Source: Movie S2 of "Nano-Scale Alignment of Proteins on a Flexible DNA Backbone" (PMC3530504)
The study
The authors build a DNA backbone from six synthetic oligonucleotides, designed as five 26 bp double-stranded segments joined by four single-stranded linkers of three thymines. Each oligonucleotide can carry one protein, joined covalently to its 5′ end by click chemistry. They test whether proteins can be assembled along this backbone and whether they can interact there.

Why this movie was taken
It is one of two movies inspecting the assembled product directly. Purified superfolder GFP (sfGFP) was attached to all six oligonucleotides, which were then hybridised. No cells are present. The diluted sample was placed on freshly cleaved mica and scanned in buffer by tapping-mode high-speed atomic force microscopy. There is no fluorescence in this image: the colours are AFM signal, presumably height (brighter is higher; the scale is not stated). Single panel, no printed labels or clock. Scan area 80 × 80 nm (about 1 nm per pixel), 145 ms per image; the file appears to repeat each image about four times.

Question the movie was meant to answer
What do the assembled protein-DNA complexes look like, and how, if at all, do their shape and arrangement change over time?

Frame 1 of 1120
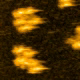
The system is a cell-free protein assembly: six oligonucleotides, each with one sfGFP covalently attached at its 5′ end, pair into a common DNA backbone. Its five 26 bp duplexes are each nearly 9 nm long and stiff, because DNA bends little over that length. The four three-thymine linkers should act as hinges, giving a chain that could stretch to roughly 45-50 nm or fold up. sfGFP itself is a rigid barrel of about 2.4 × 4 nm, so shape changes should come mainly from hinge bending and from proteins moving on their tethers. The movie tests whether the proteins stay together and how far the assembly rearranges while held on mica.

At the start, two separate particles lie fully in view and at least two more are cut off by the field edge. Each whole particle is about 30-40 nm across and lumpy, with roughly five unevenly spaced peaks, probably sfGFPs standing above the thinner DNA. That fits a nearly or fully loaded backbone, but tip broadening merges neighbours, so six cannot be counted. Neither particle is a straight chain; both look compact, as if bent at the hinges, although no DNA path is resolved. The pointed trailing edges are probably scan drag rather than structure. Motion cannot be judged yet.

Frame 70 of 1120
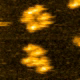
Both complexes hold together while their parts shift against one another, as expected of stiff duplexes joined by flexible linkers and tethered proteins. Over about 2.5 s (allowing for repeated images), the upper assembly opens from a tight stack of lobes into a rough ring: a gap appears on one side late in the interval, and by now some five or six peaks surround a low centre. The backbone has probably swung at one or more thymine hinges, though sfGFPs pivoting on their tethers could add to this, and the DNA path remains unresolved.

The lower assembly mostly keeps its zigzag order of peaks. Its upper end narrows and stretches briefly, then returns to a paired shape, suggesting thermal wobble around weak mica contacts, perhaps helped by tip taps. Neither complex visibly sheds a lobe. A loose particle does reach the field edge beside the upper assembly in the last three images, smeared along the scan lines, so some material on the mica is probably barely held, whether a free protein or a fragment.

The late sideways move of about 9 nm is shared by every particle, so it is a scan offset or drift, not diffusion.

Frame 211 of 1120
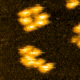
Both assemblies keep flexing without coming apart, as expected if the thymine linkers and protein tethers move while the duplexes stay stiff. Over about 5 s, the upper assembly's ring is at first unstable: its low centre nearly closes about 1-1.5 s in and again between about 2.6 and 3.5 s. It then reopens widely with a gap on one flank and stays open more steadily to the end. Six peaks now stand apart around it, so my earlier view that six could not be counted no longer holds for this assembly. The count fits one sfGFP per oligonucleotide, though height alone cannot identify each peak.

The lower assembly opens and shuts before it settles. A cleft appears between the upper pair and the lower arm by the next image, closes again for several images and recurs; only in the second half does a hooked chain with its tail swung outward predominate. Its opposite end lobe stretches away for single images and, late, for about three in a row, each time folding back beside its neighbour, as a tethered part would. Thermal bending at the hinges probably drives this, with mica contacts holding some poses and tip taps perhaps contributing.

The loose particle beside the upper assembly is gone within two images, with both assemblies still intact.

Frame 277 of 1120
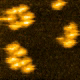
The lower assembly folds up compactly for a moment, so the hooked chain was only one temporary pose. Its tail lobe stays swung outward for most of this roughly 2.4 s interval, and its upper end lobe once stretches away and returns. About 0.5 s before the end, within one or two images, the cleft closes and the upper end lobe packs against the middle lobes. The tightest pose lasts about two images; the upper end then swings back, and the cleft reopens and narrows to a slit by now. Thermal hinge bending and tether movement, with shifting mica contacts, probably explain this; tip taps may help. Its six peaks are now separate, so both assemblies fit full sfGFP loading.

The upper assembly keeps its six-peak ring, its centre filling only briefly, once early and once late. One flank lobe ends streaked along the scan, probably a loosely held sfGFP moving or being dragged.

A scan offset of about 15 nm brings most of a third assembly into view. It shows about four lobes, one low and to the side, so it may be incompletely loaded or have hidden, overlapping proteins.

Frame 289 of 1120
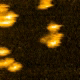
The third assembly, now wholly in view, rearranges internally within about 0.4 s. Its two end lobes stay roughly 16 nm apart while the middle lobe drops in height and packs toward the lower end, leaving only a low, narrow neck to the upper lobe. The ends are probably held by mica contacts while a tethered sfGFP or hinged duplex moves between them, perhaps nudged by the tip. The neck could be DNA or a tether, showing little protein there, but it is not resolved. A streaky extra lobe appears briefly between the middle and lower lobes, weakly favouring hidden proteins over incomplete loading. The low side lobe persists.

The lower assembly's compact fold did not last: its cleft reopens by the next image as its tail swings out, then the tail moves back partway while the cleft stays open. The upper assembly keeps its low centre until it is cut off.

A shared scan offset of about 17 nm moves the first two assemblies partly out of view; they have not detached.

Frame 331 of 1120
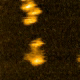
Over about 1.5 s, the third assembly's middle part shuttles between its two ends, as expected of a tethered sfGFP or a duplex free to swing on its thymine hinges. The ends are not fixed either: in the first image, the upper end drops and swings aside until the ends are only about 14 nm apart, then stretches back to about 18 nm by the next. A scan offset in that image may exaggerate the sideways part. The middle lobe leaves the lower end, stands as a separate peak for a few images, and next packs against the upper lobe. It then fades into a low, streaky column, so its earlier packing against the lower end was only temporary. Line-to-line streaks suggest it moves within milliseconds, faster than one image captures, perhaps pushed by the tip.

The lower end looks the better held. The upper pair later swings sideways by several nanometres and returns, although the scan was being re-offset then. The side lobe stays low throughout, so it could be exposed duplex rather than an upright protein.

A neighbouring assembly, revealed by the offset and still cut off, behaves similarly: its middle lobe sinks and then reappears, restoring a zigzag. Neither visibly sheds a part.

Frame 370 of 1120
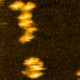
The neighbouring assembly shows how far the jointed backbone can stretch. Another scan offset (about 15 nm) reveals six peaks in a bent, open chain: two side by side at one end, then four in a zigzag. Neighbouring peaks sit roughly 7-11 nm apart, around the 9 nm duplex length, and the path through them totals about 45 nm. This fits one sfGFP per oligonucleotide on a largely unfolded backbone, though two touching, incomplete assemblies are not excluded.

The third assembly keeps changing pose over about 1.4 s. Its upper end drops toward the lower end and spreads into two lobes, lifts away again, then swings sideways by about 12 nm between one image and the next. The low middle column becomes a curved arm with two small peaks, and the whole finishes as a compact stack. The ends vary from about 13 to 18 nm apart, and only the lower end looks firmly held. The extra peaks favour overlapping proteins over missing ones. The side lobe remains low.

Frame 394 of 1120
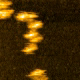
The open chain keeps its order and overall stretch for nearly 0.9 s while one link fluctuates strongly, so flexibility here is local. The upper pair stays about 33 nm from the far end lobe, and the path through all six peaks remains about 45-48 nm. The fifth peak, beside the end lobe, stands out to one side, then shrinks to a scan-line-thin streak reaching the opposite side. It returns, thins again, and finally packs against the fourth peak. Streaks this thin mean movement within milliseconds, as expected of an sfGFP on its tether with little grip on mica, perhaps pushed by the tip.

Late on, the third peak swings about 4-5 nm sideways relative to its neighbours and its spacing from the fourth widens, probably by bending at a thymine hinge. Persistent order favours one fully loaded backbone, without excluding two touching assemblies.

The third assembly unpacks from its compact stack by the next image, its upper end becoming one tilted lobe above a low, streaky region, before scan offsets cut most of it off.

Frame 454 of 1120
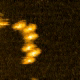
The open chain has a second mobile site, so its flexibility is less confined to one link than I said. Over about 2.2 s the third peak leaves its place midway along the chain, packs against the fourth, then crosses back to settle beside the second, where it remains. Each move leaves a low link about 11-12 nm long on the side it vacated. That is near one duplex plus linker, so the link is probably backbone with no upright sfGFP over it, though it is not resolved. This strengthens the case for one continuous assembly. The third sfGFP may be swinging on its tether, or a hinge may be carrying it.

The fifth peak still shuttles: it joins the end lobe, returns to the fourth, swings out as a streak, and finishes as a distinct peak between them. Yet the ends stay about 34-37 nm apart, so weak mica contacts probably hold the overall stretch while inner parts move thermally, perhaps with tip help. Six peaks remain; the late shared shift is scan offset.

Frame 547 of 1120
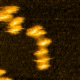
The open chain changes its bends while keeping its reach: over about 3.4 s its ends stay roughly 34-39 nm apart, while the path through its peaks fluctuates between about 40 and 49 nm and ends near 40 nm. The two peaks at the upper end draw together, from about 10-12 nm to 4-5 nm, but not steadily: they nearly meet about two-thirds of the way through, separate again to about 11 nm within 0.3 s, and then close once more. The third peak settles roughly midway again, after briefly dimming, so its place beside the second was only temporary. A low link about 11-12 nm long, probably duplex, separates it from the second.

The fifth sfGFP remains the loosest: it stands outward with stray streaks beside it, thins, packs low against the fourth, then ends as a streak in line with the chain. Hinge bending or tethered proteins leaning together could explain the closing, with possible tip help. Six peaks persist. Another assembly, newly entering beside the upper end, nearly touches the first peak at times, yet the two remain separate. The final shared shift is scan offset.

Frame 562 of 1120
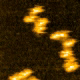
The open chain's second sfGFP now proves mobile too, making a brief excursion while the assembly keeps its reach. Over roughly 0.55 s, the second peak leaves the first, packs toward the third over the low link between them, dims, then settles back against the first as one fused bar. Its place can therefore change without the backbone visibly letting go; a tethered protein swinging over an anchored duplex is the simplest reading, though hinge bending is possible. The ends stay about 35-37 nm apart.

The fifth sfGFP stops streaking for three images, resting as a low, distinct peak, probably on a brief mica contact, then blurs into the end lobe. A fast shared scan offset of about 26 nm could skew shapes, so I would not read the tail's small sideways bend as a hinge event.

The neighbour beside the chain's upper end, now wholly in view, is a separate assembly from the third one, which lies beyond the chain's far end. It is a four-lobed zigzag about 18-21 nm long, and its lower pair closes at the end. Two sfGFPs may be hidden or absent.

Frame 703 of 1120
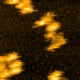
The open chain gives up its long reach: over about 5 s its ends close from roughly 35 nm to 25-27 nm, mostly because the far end draws toward the upper peaks. The shortening comes in stages and outlasts the shared scan offsets, so skew alone cannot explain it. The end has probably slipped off a weak mica contact, letting the thymine hinges fold the tail, so the steady reach I noted earlier was a temporary pose.

Early on, the third sfGFP packs against the fourth again, exposing a low link, then returns. The first two peaks separate to about 12 nm, undoing their fused bar. The fifth swings outward, streaks and returns while the tail shortens. Six peaks remain traceable until the tail's last three blur into a low, curved arm, probably mobile or tilted proteins over DNA; loss of one cannot be excluded.

The four-lobed neighbour's lower pair opens and closes repeatedly without a fifth lobe standing clear, which strengthens the case for incomplete loading. On the other side, a cut-off assembly with lobes around a low centre comes further into view. Adding up the scan offsets places it where the first upper assembly lay, so this is that ring returning. The third assembly's upper end also reappears beyond the chain's far end.

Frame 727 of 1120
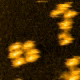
The open chain partly re-extends as its tail straightens, so the folded tail was also a passing pose. By the next image the blurred, curved arm becomes a roughly straight column. The distance from the outer peak of the upper pair to the far end rises from about 26 nm to 29-32 nm over the roughly 0.9 s, probably by reopening at thymine hinges. Six peaks separate again, so the possible loss of an sfGFP I raised is not supported.

The fourth sfGFP now looks mobile: its peak sits low beside the fifth, rises nearer the third, fades into streaks, then re-forms midway with a low link on each side. As at other sites, a tethered protein swinging on a held backbone fits best, with possible tip help.

A shared scan offset brings the returning first upper assembly fully into view: six peaks around a low centre, about 30 nm across, much as when it left some 15 s earlier. It fits full loading on a folded-back backbone, and stays ringed throughout while the open chain's tail fluctuates, so close packing may steady it. The third assembly, partly back beyond the chain, still carries its low side lobe.

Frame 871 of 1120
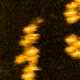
The first upper assembly holds its ring while its sfGFPs still move, so close packing or mica contacts may limit the backbone more than the tethered proteins. It keeps a low centre bordered by about six peaks for some 4.4 s, apart from brief partial filling, until scan offsets cut it off. Early on, its middle flank peak breaks into streaks as the centre widens, then re-forms, as expected of one sfGFP briefly losing its grip. The open chain's tail bends sideways at its end before leaving view.

The offsets also bring back the bent assembly about 32 nm long below the ring, with five or six peaks in its hooked chain. Its place relative to the ring shows that it is the first lower assembly.

On their other side lies a new column with about eight peaks. Once both its ends are in view, the distance from its low tip to its last lobe is about 49 nm. It grows to about 55 nm as an end peak, streaky and then unseen for several images, re-emerges beyond that lobe. This is close to the reach of one backbone, but eight peaks favour two assemblies touching or overlapping. The tip stays low and streaky for about 1.7 s, perhaps duplex without an upright sfGFP, or a loosely held protein.

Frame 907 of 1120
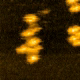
The column's lower end comes loose again and loses a visible peak, probably because a tethered sfGFP there has little grip on mica. Over about 1.3 s, the end lobe first sits stacked below its neighbour for about four images. It then swings out beside it, flattens into a thin bar with stray streaks, and is gone by the current image, all within about 0.7 s. Meanwhile the two side-by-side lobes above fuse into one bar, so the protein may have folded back there. Blurring by rapid motion, tip displacement or true loss cannot be excluded; the neighbouring end peak stays.

The column still spans about 48-57 nm, tip included, so its length alone fits one backbone; its eight peaks before the disappearance favour two touching assemblies.

At the other end, the low tip stays faint and swings further sideways until a gap appears, as expected of a mobile tether or duplex. The other shared movement is scan offset.

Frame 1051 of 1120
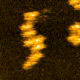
The column recovers its missing end peak, so the sfGFP there was probably blurred, folded back or lying low rather than lost, correcting the disappearance I reported. A lobe is back beside the lower end peak within about 0.3 s. Over the rest of the roughly 5.2 s interval it swings through a wide arc: obliquely downward, sideways as a thin streak, and at times up beside the next peak along, ending downward again. For a couple of images it cannot be told from the side lobe. A tethered protein or end duplex with weak mica grip would behave this way.

Two lobes nearer the other end stand stacked, merge, then become one wide bar, exposing a low link below, probably DNA. They are stacked again by the current image, so this opening was also temporary. The side lobe in the middle changes partners, packing first against the lower of two neighbours, then mostly against the upper.

The faint tip keeps shifting and streaking without gaining an upright peak. Seven or eight peaks persist over about 50-55 nm, again favouring two touching assemblies. Thermal motion probably drives these rearrangements, with possible tip help.

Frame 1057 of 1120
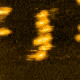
The column bends within two image intervals (about 0.3 s) while keeping its overall reach, so its flexibility again lies in local parts. The topmost peak and the last peak before the mobile end lobe stay about 40 nm apart. The second and third peaks swing sideways by some 6-7 nm relative to their neighbours, and the gap above them narrows from about 12 to 8 nm. A low link, probably duplex, opens below the pair. A hinge may be carrying both proteins, since they move together. Most of this swing comes in the second step.

The end sfGFP is looser: it sweeps from obliquely downward to alongside the column as a streaked patch, then persists only as thin streaks beside its neighbour. It probably moves within milliseconds, perhaps with tip help, rather than being lost.

The faint tip appears for one image as a low strand about 14 nm long joined to the top lobe, which favours DNA or tether without an upright protein. The shared scan offset could skew the lower end slightly.

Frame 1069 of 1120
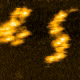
The column's mobile end sfGFP comes and goes while the rest keeps its span, so the protein was not lost: it grips mica only briefly and moves on its tether or on a free-swinging end duplex. Within three images (about 0.45 s) it stands out obliquely some 14 nm from its neighbour, dissolves into streaks beside the column, then re-forms about 10 nm away. Meanwhile, the topmost and lower end peaks stay 41-42 nm apart.

Between them, the second and third peaks keep drifting to one side of the fourth, bowing the column, and a low link, probably duplex, shows below the third. Hinge bending fits, though the 11 nm scan offset in the last image may exaggerate it. The middle side lobe packs to within about 6 nm of the fourth peak, having been nearer 10 nm.

The faint tip goes from a detached patch to a thin strand about 12 nm long, again favouring DNA without an upright protein.

The offset also exposes a crowded, cut-off neighbour with at least six peaks around small gaps; its loading cannot be judged.

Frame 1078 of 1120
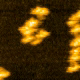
The neighbour, now wholly in view, folds into a ring-like shape much as the first upper assembly did, but it is a different assembly, lying on the opposite side of the column. Ring-like folding therefore recurs in separate assemblies. About six lobes sit around a small low centre, within roughly 39 × 31 nm. Full sfGFP loading fits, so its loading can be judged after all, but two lobes have split crests and extra proteins are not excluded. Over about 0.3 s it opens at one side: the top lobe narrows to a bar and a gap replaces the taller bridge to the bright lobe below. A low link persists on the other flank, probably DNA, so a tethered protein probably shifted without the backbone letting go. The lower ring barely changes.

The column's mobile end sfGFP lies obliquely against its neighbour, then in the last step reaches about 8 nm farther along the column, exposing a low link. A swinging tether or end duplex fits, with possible tip help. The roughly 19 nm shared sideways shift is scan offset, which hides the column's far side.

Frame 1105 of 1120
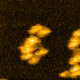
The ring-like assembly regains and then loses its upper protein contact within about 1 s, so this opening is reversible. The top lobe tilts, a tall bridge to the bright lobe below re-forms for about three images, and a gap returns now. The top lobe also resolves into two peaks about 8 nm apart, too wide for one sfGFP barrel. Some seven peaks are now visible, weakening my six-protein reading: one may be raised duplex, or two assemblies may touch. The lower ring moves after all: its upper flank opens into a low, streaky link, probably DNA or a tether, as its proteins separate.

The column's end sfGFP streaks, sits compactly in line for about four images, then swings outward and up beside its neighbour in the last two. The peaks next to it and the low link midway keep their places, so the swing is local, as expected of a tether or end duplex, perhaps with tip help. The roughly 16 nm shared shift is scan offset.

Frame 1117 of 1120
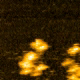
The ring-like assembly opens into a hook while its proteins stay together, so its closed shape was also a passing pose. Over about 0.45 s, the low link across the ring's upper flank first strengthens slightly, then gives way to a gap crossed by thin streaks, probably from a mobile tether or a duplex with little grip on mica. The flank lobe shifts only slightly. The top pair stays about 15 nm from the bright lobe, but a low link joins them for two images before fading to faint streaks. DNA or a tether seems likely, modestly favouring one connected assembly. Seven peaks persist, so the loading remains uncertain.

The column rearranges more. Its low midway link, which I said kept its place, fills by the next image. A gap opens above the second visible lobe, which finishes lower, several nanometres outward and nearer the peaks below. A swinging sfGFP or a hinge could do this, with possible tip help. The roughly 16 nm shared shift is scan offset; it hides the end sfGFP.

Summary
The assembly works as a jointed chain. Stiff 26 bp duplexes, about 9 nm each, probably bend at the thymine hinges while tethered sfGFPs swing above them. Over about 41 s (allowing for repeated images), the scan window was moved repeatedly across a patch of mica, and at least seven assemblies came into view; each held together and kept changing pose. The first two opened, ringed and folded within seconds (0-10 s). The upper one's ring became steadier after about 6 s and was still ringed when it returned to view at about 23-32 s. A third moved its middle part between its ends (10-13 s). Another lay as an open six-peak chain with a path of about 45-48 nm. It kept its ends roughly 33-39 nm apart from about 13 to 20 s while inner peaks shifted, shortened to 25-27 nm by 25 s, then partly re-extended by 26 s. A four-lobed zigzag beside it never showed more lobes. A column of about 48-57 nm with seven or eight peaks, probably two touching assemblies, repeatedly lost sight of an end protein and recovered it (31-38 s). Beyond it, a different ring-like assembly of about seven peaks opened into a hook by 40 s. Thermal motion and changing mica contacts probably drive all this; the tip may help.

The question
The movie answers partly. The complexes appear as lumpy clusters or bent chains, and the first two and the open chain commonly show six peaks, fitting one sfGFP per oligonucleotide; the single assembly in the companion movie also shows about six. They have no single shape: stacks (frame 1), rings (211, 727), an open zigzag (370, 562) and a hook (1117) all appear. Local poses interconvert within fractions of a second to seconds, although the first ring kept its overall fold whenever it was in view later. Parts that fade usually return (703-727, 907-1051), so no protein loss is established. The movie does not settle loading or architecture: the DNA path is not resolved, peaks cannot be identified individually, and some objects show four, seven or eight. Mica and tip forces also mean that rates and shapes need not match those in solution; high-speed AFM tips can disturb even streptavidin-biotin binding under gentle scanning (PMC7496922).

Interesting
1. Some sfGFPs were much more mobile than others. The open chain's fifth peak and the column's end peak repeatedly streaked while neighbours stayed. This could reflect attachment site or chance mica grip. Moderately sure of the difference, unsure of the cause. Test by leaving out one sfGFP at a time and varying tapping force.

2. Low links about 11-12 nm long appeared when peaks moved aside, near one duplex plus linker, with a signal about 40% of that of the neighbouring peaks. They may be bare backbone, with proteins swinging over it. Fairly likely, but unresolved. Test with protein-free backbones, altered duplex lengths, and linkers lengthened or made fully double-stranded.

3. Ring-like folding occurred in two separate assemblies, and seven- or eight-peak objects persisted. Wild-type GFP forms weak dimers that a lysine at residue 206 disrupts (PMC6471090), so weak sfGFP contacts might favour closure or joining; mica crowding or faulty hybridisation could also explain it. Low confidence. Test with dimerisation-weakened sfGFP (V206K), greater dilution, native gels or mass photometry, and FRET between differently coloured proteins in solution.

